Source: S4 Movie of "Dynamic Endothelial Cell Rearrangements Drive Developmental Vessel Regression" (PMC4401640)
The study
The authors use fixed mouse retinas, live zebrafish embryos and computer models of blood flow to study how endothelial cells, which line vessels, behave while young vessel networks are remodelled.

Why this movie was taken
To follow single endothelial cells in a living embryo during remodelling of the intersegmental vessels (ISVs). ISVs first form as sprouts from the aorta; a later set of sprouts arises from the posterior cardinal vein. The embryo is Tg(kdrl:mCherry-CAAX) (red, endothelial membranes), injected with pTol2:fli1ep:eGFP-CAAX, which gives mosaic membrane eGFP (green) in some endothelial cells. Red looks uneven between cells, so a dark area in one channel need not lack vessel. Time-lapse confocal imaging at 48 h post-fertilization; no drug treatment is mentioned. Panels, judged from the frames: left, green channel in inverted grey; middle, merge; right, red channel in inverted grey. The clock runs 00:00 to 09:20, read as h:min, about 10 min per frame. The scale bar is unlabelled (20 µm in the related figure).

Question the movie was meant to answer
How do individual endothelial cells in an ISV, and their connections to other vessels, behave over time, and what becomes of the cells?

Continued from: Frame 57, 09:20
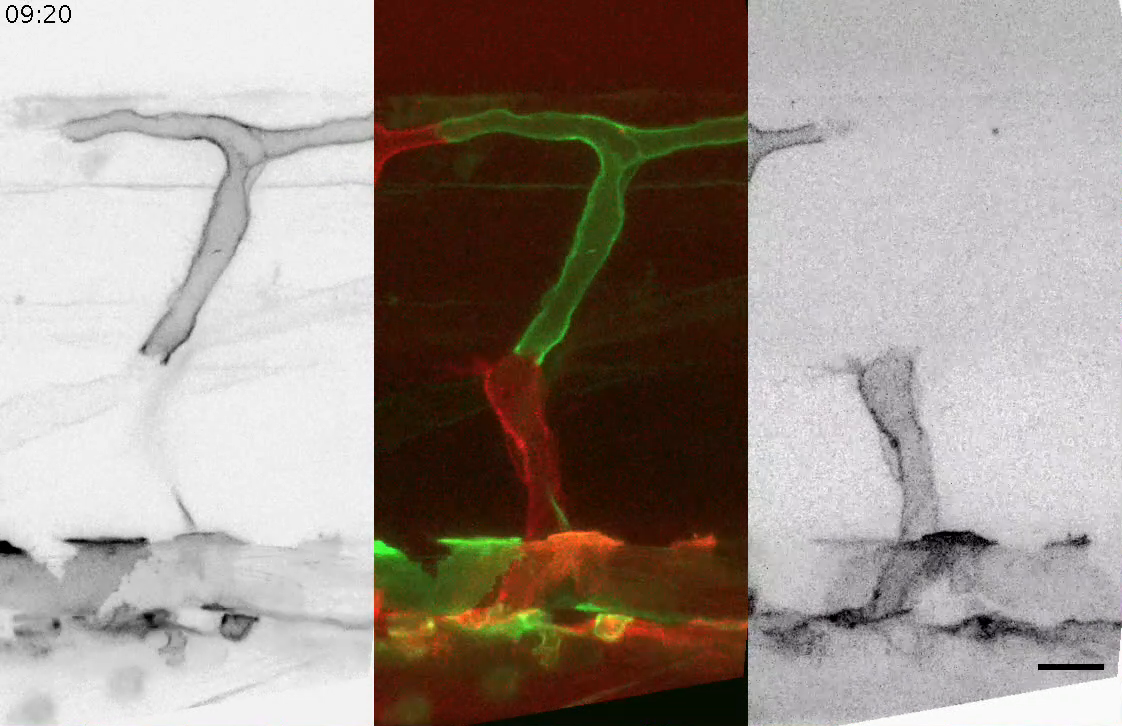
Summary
An intersegmental vessel (ISV) is a tube of few endothelial cells that can be re-plumbed as cells move and exchange junctions. At 00:00 the eGFP-marked ISV joins the dorsal vessel (DLAV) to the aortic roof through a slender stalk, which becomes a thread by 00:50. Paired membrane edges suggest a lumen in its upper part by 02:00, although this closes locally by 02:40. A faint mCherry-marked sprout lies beside the lower ISV by 00:50, probably contacts it by 03:10 at the latest, explores with a forked tip, and becomes a wide, smooth tube by 04:20. The ISV then probably inflates down to this contact, leaving the aortic thread as a bypassed remnant by 05:30. The thread releases from the aorta between 06:10 and 06:40, retracts in slow and fast steps, and is absorbed by 08:50. The tube looks closed at its lower end until 08:30, is continuous to its base from 08:40, and by 09:20 meets the ISV at a probable open mouth. Its base crosses the aorta toward the deeper vein, making a venous origin likely.

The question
The movie answers this partly. It shows clearly that an ISV endothelial cell can leave a regressing aortic branch by withdrawing into the remaining vessel, without visible death: compare the thread at 05:30, the tail at 07:40 and its absence at 09:20. It also shows a second sprout apparently replacing that connection (02:00, 05:30, 09:20). Junctions, nuclei and flow are not visible, so cell number, a shared lumen and perfusion are inferred. The sprout's venous origin is supported by its base at 09:20 but was not followed from its start. One vessel cannot show how common this fate is or whether flow causes it; in other zebrafish work most venous sprouts form such three-way connections, and either link may then be lost (PMC6737902).

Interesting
1. The aortic thread persists for about three hours after probable contact with the sprout, and detaches only after the ISV widens at the join. Yet the stalk had already thinned by 00:50, before any visible join. In other work, some ISVs thin, collapse or even detach from the aorta without venous sprouts (PMC6737902), so a new route is not strictly required; it might instead speed or complete release. I am confident of the order, not of cause. Imaging junctions and blood flow, then ablating the sprout, would test it.

2. Along the DLAV, the eGFP and mCherry tips repeatedly advance and retreat, often in opposition, while overlapping. Neighbours may be sliding along shared junctions. The movements are fairly certain; coordination is not. Kymographs with a VE-cadherin reporter, with and without actomyosin inhibition, could test it.

3. A short eGFP streak at the aortic roof appears at about 05:00, beside the still intact thread, and is distinct at 09:20. It therefore is not membrane left by the withdrawn branch; a weakly labelled cell at the new tube's base is more likely. I am confident of the timing, not of the cell's identity. Photoconverting single aortic or venous cells beforehand would reveal its source, and longer imaging its fate.

